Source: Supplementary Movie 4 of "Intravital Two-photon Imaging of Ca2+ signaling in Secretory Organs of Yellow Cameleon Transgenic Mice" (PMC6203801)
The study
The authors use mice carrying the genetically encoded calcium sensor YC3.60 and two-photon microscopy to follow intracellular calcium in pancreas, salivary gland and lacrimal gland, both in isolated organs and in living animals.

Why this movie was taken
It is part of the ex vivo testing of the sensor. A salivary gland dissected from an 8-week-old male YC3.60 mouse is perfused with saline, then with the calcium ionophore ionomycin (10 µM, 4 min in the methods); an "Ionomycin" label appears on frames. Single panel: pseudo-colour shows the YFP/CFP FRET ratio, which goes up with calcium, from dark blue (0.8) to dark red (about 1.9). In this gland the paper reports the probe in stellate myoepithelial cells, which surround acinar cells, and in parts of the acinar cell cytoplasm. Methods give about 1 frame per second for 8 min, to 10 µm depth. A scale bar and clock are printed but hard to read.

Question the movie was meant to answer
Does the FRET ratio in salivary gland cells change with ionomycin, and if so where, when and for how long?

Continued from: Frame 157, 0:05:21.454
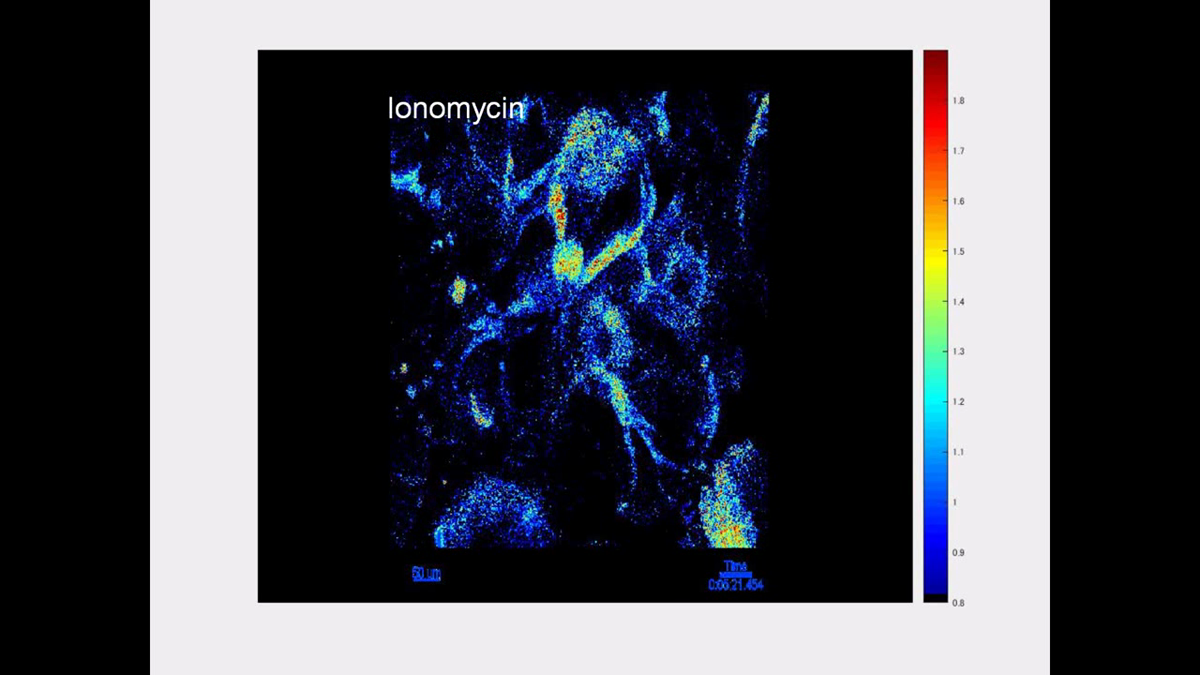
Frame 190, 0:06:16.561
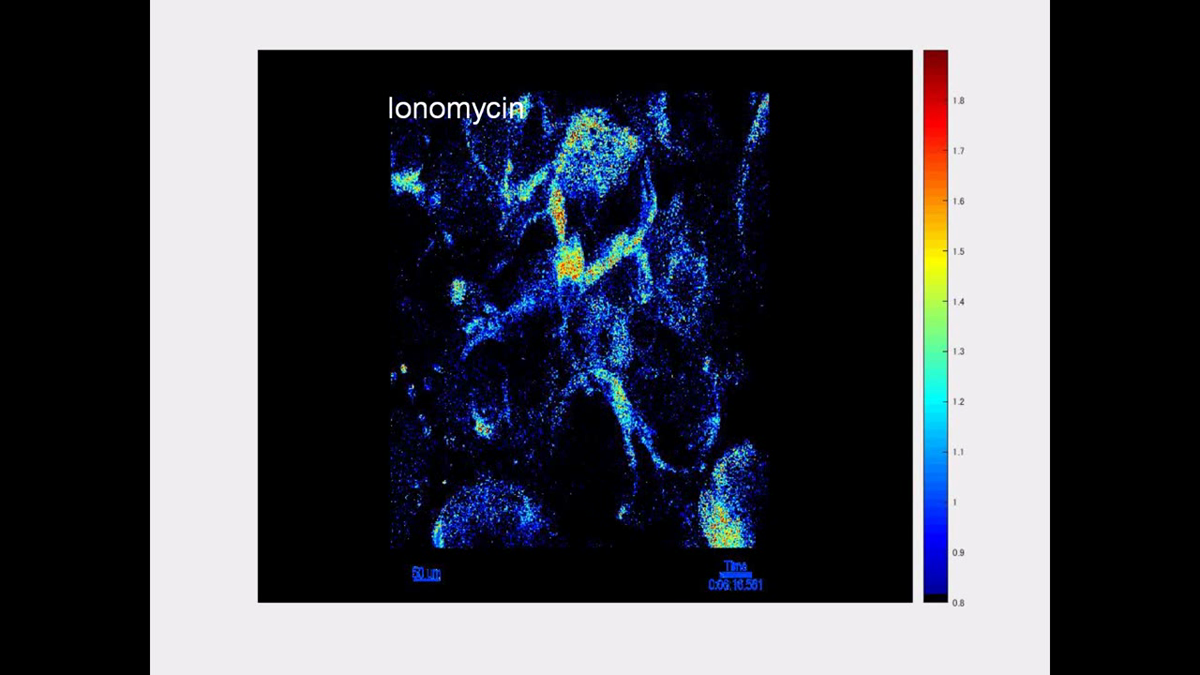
The probable cell body now overtakes the diagonal arm, so the calcium peak has passed from the early-responding arms to this late compartment. Its ratio rises from about 1.4–1.5 to 1.5–1.6, mostly by about 5:50, and then levels off with little change in outline, about three minutes after the label appeared. The diagonal arm meanwhile eases to about 1.3–1.5. Diffusion from that arm alone cannot explain a higher level in the body, so continued ionophore entry or slower clearance there is more likely. The upper arm, still near 1.5–1.7, could also feed it.

The granular mass beyond the forked arm peaks at about 5:30 and starts to ease, so this slow responder too begins to clear calcium. The upper swelling narrows and loses some of its highest signal, and the small profile outside the left acinus falls to about 1.2–1.4, fitting partial recovery. The forked arm largely holds. A profile at the tissue's left edge rises modestly to about 1.2–1.4, so responses remain asynchronous.

The left acinus regains most of its length, its lower rim returning nearly to where it was before the label. The reversal supports a contraction that is relaxing, but the outer process and the cytoplasm above the forked arm fade meanwhile, so focus is still shifting.

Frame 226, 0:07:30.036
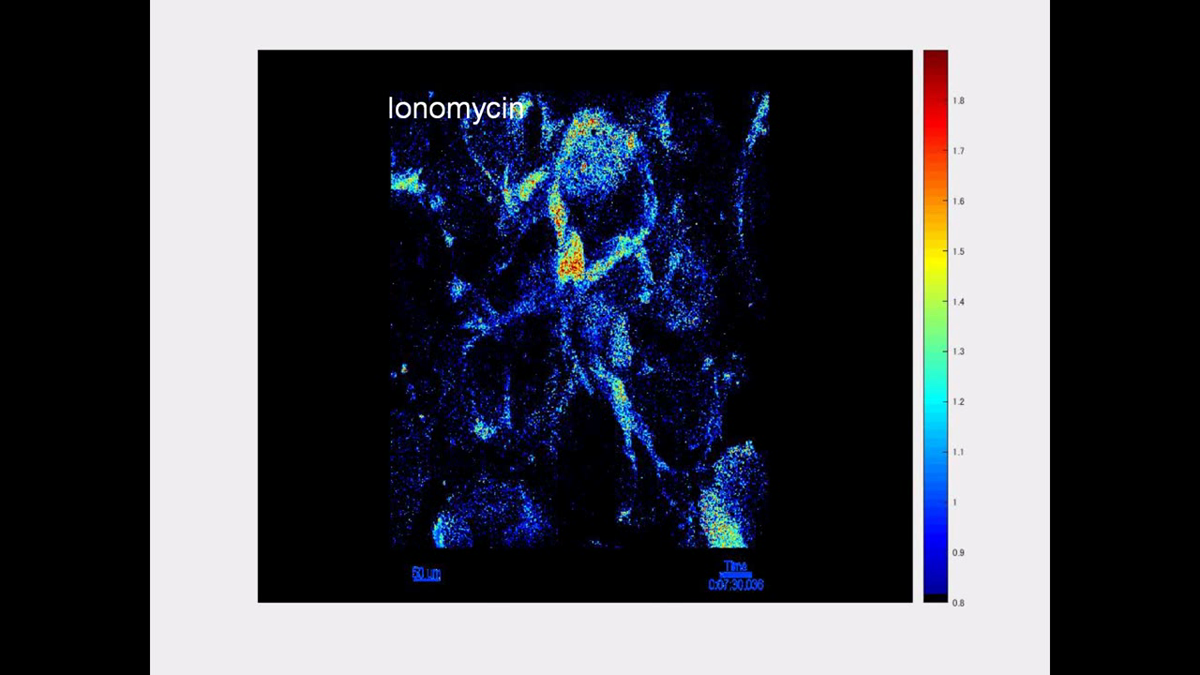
Calcium is now held highest in the probable cell body while most of its neighbours recover, more than four and a half minutes after ionomycin was labelled. Its plateau persists, with the core stepping up to about 1.6–1.7 near 6:44, dipping slightly around 7:11 and returning, while the body as a whole changes little. The diagonal arm meanwhile sinks to about 1.2–1.4, so the two compartments are diverging. Continued ionophore entry with weaker clearance, or overloaded stores and mitochondria in the body, could explain this; the upper arm, still near 1.5–1.7, may also supply it.

The forked arm eases, the granular mass beyond it continues its slow decline, and the small profiles outside and below the left acinus drop to about 1.1–1.3, consistent with pumps regaining control there.

The body becomes narrower and more wedge-shaped. Contraction is possible, but a thin process appears below it while one limb of the forked arm fades, so focal shift is likelier. The left acinus has returned to its original length by about 6:34 and stays there, so if it contracted earlier it is now relaxed, with its own arms near resting calcium even while the body remains high.

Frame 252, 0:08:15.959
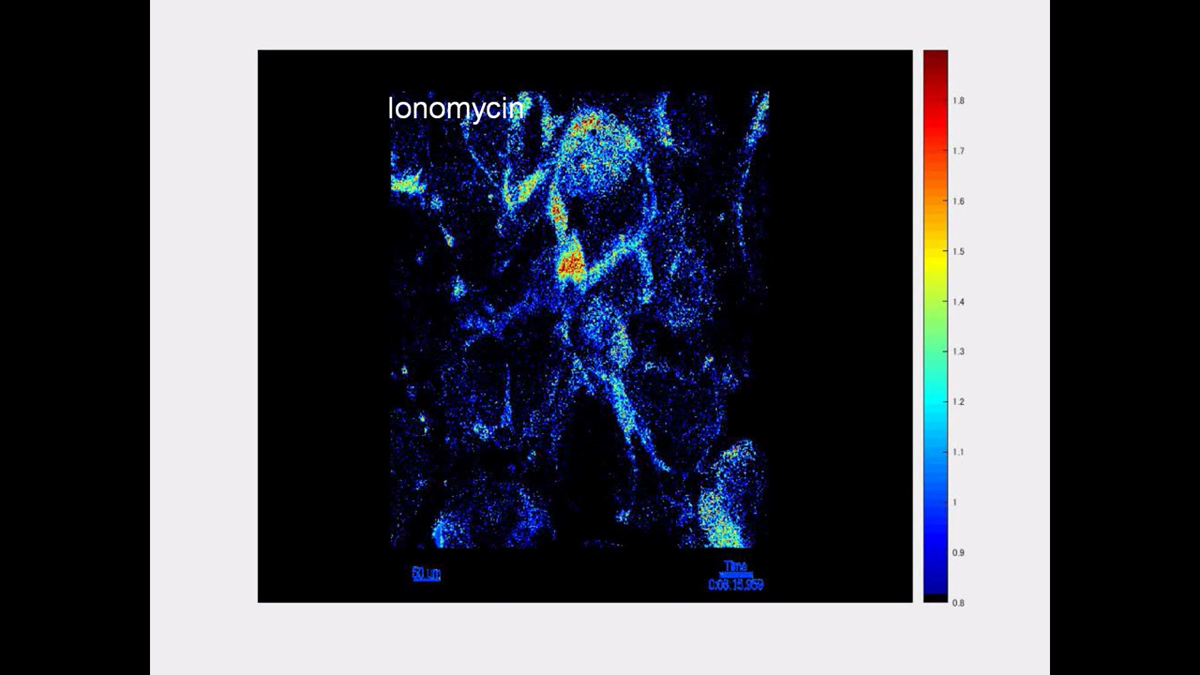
The gland ends the recording still split: the probable cell body holds its calcium high while most connected arms have settled near resting levels. The body stays near 1.6–1.7, slightly higher at its core around 7:40–7:50, about five and a half minutes after the ionomycin label appeared. The upper arm keeps a patch at about 1.6, while the diagonal arm eases to about 1.2–1.3 and the forked arm to about 1.1–1.3. Clearance therefore probably balances or exceeds entry in the arms but not in the body. The label outlasts the 4 min exposure given in the methods, so the movie cannot show whether the ionophore has been washed out.

The body's wedge shape no longer narrows, and the left acinus keeps its original length, so nothing is contracting now. The left-hand arms fade while a rounded outline sharpens below the body, again suggesting focal shift.

Across the movie, ionomycin raises calcium unevenly. Probable myoepithelial arms respond first and the body late, while two granular masses that may be acinar or ductal show a small early rise and a larger slow one. The sparse cytoplasm of the ring-shaped acini gave at most a faint rise. The left acinus shortened reversibly after the drug, which makes myoepithelial contraction probable but not proven.

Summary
Acini make saliva, and myoepithelial cells hold them from outside. In other work, calcium drives acinar fluid secretion (PMC8352588) and, in lacrimal gland, myoepithelial contraction (PMC8626846). Ionomycin bypasses receptors, carrying calcium across membranes until pumps and stores can no longer balance it.

From 0:27 to about 2:36 the gland stayed near rest: most arms read 1.0–1.3 and the probable myoepithelial cell body 0.9–1.0, with a few profiles already high and a slow upward creep in some arms. By 2:54, soon after the label appeared at about 2:40, several arms and swellings had patches at 1.6–1.8. They then diverged. Arms around the left acinus fell from about 3:13, while the diagonal arm stayed near 1.5–1.7 until about 4:26, then sank to 1.2–1.4 by 7:30. The cell body rose slowly from about 3:22, reached 1.4–1.5 at 5:21, and its core stayed near 1.6–1.7 from about 6:44 to the end at 8:15. The left acinus shortened from about 2:45, was about a fifth shorter than at 1:31 by 4:26, and regained its length by about 6:34. Calcium entry probably outpaced clearance for different lengths of time in each compartment. Focus also drifted, so some falls may not be recovery.

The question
Partly answered. The FRET ratio does rise with ionomycin in probable myoepithelial cells: compare the arms at 2:36 and 2:54, and the cell body at 2:54, 5:21 and 8:15. Arms respond within about 20 s of the label; images 9 s apart cannot time this better. Some decline within a minute and others over several minutes, while the body and part of the upper arm remain high at 8:15, so full duration is unknown. Two granular masses, possibly acinar or ductal, also respond. The domed one below the left acinus rises by only about 0.1 from 2:45 and recovers by about 4:17; the one beyond the forked arm rises from about 3:40, peaks near 5:30 and is still above rest at 8:15. Elsewhere the sparse acinar signal gains only a faint rim after the label. Anything at or below 0.8 is drawn black, so small acinar changes could be hidden; in the paper's pancreas movie the same sensor and drug give a strong rise across acinar tissue. Focal drift, no vehicle control and uncertain washout limit timing and cause. The printed bar, if 50 µm, makes the cell body several times larger than known myoepithelial bodies (10–15 µm in lacrimal gland, PMC6028591), so cell identities are provisional.

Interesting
First, the probable cell body responds later than its arms but stays high longer. This could reflect lower surface-to-volume ratio, stronger buffering or a nuclear contribution. I am fairly sure of the delay, but not of the cause or that all parts belong to one cell. Z-stacks with membrane and nuclear markers, repeated in calcium-free saline, would help.

Second, the left acinus shortens after ionomycin, stays short while calcium in its own arms falls, and then re-lengthens. Contraction with slow, smooth-muscle-like relaxation would explain this; oxytocin shrinks lacrimal acini through such cells (PMC6028591). I am fairly sure of the movement, which spacing between other landmarks does not share, but only moderately sure of the cause, because a few percent precede the label and oblique arms shift as focus moves. Volumetric imaging of acinar size with ionomycin, vehicle and a myosin inhibitor could test this.

Third, peripheral processes respond late: an arm beside the upper acinus and a left-edge profile read about 1.3–1.5 at 8:15, higher than at 5:21. Slow drug penetration, different clearance or late calcium overload could explain this, but focus could contribute. My confidence is low; co-perfused dye, a depth series and a viability stain would separate these.

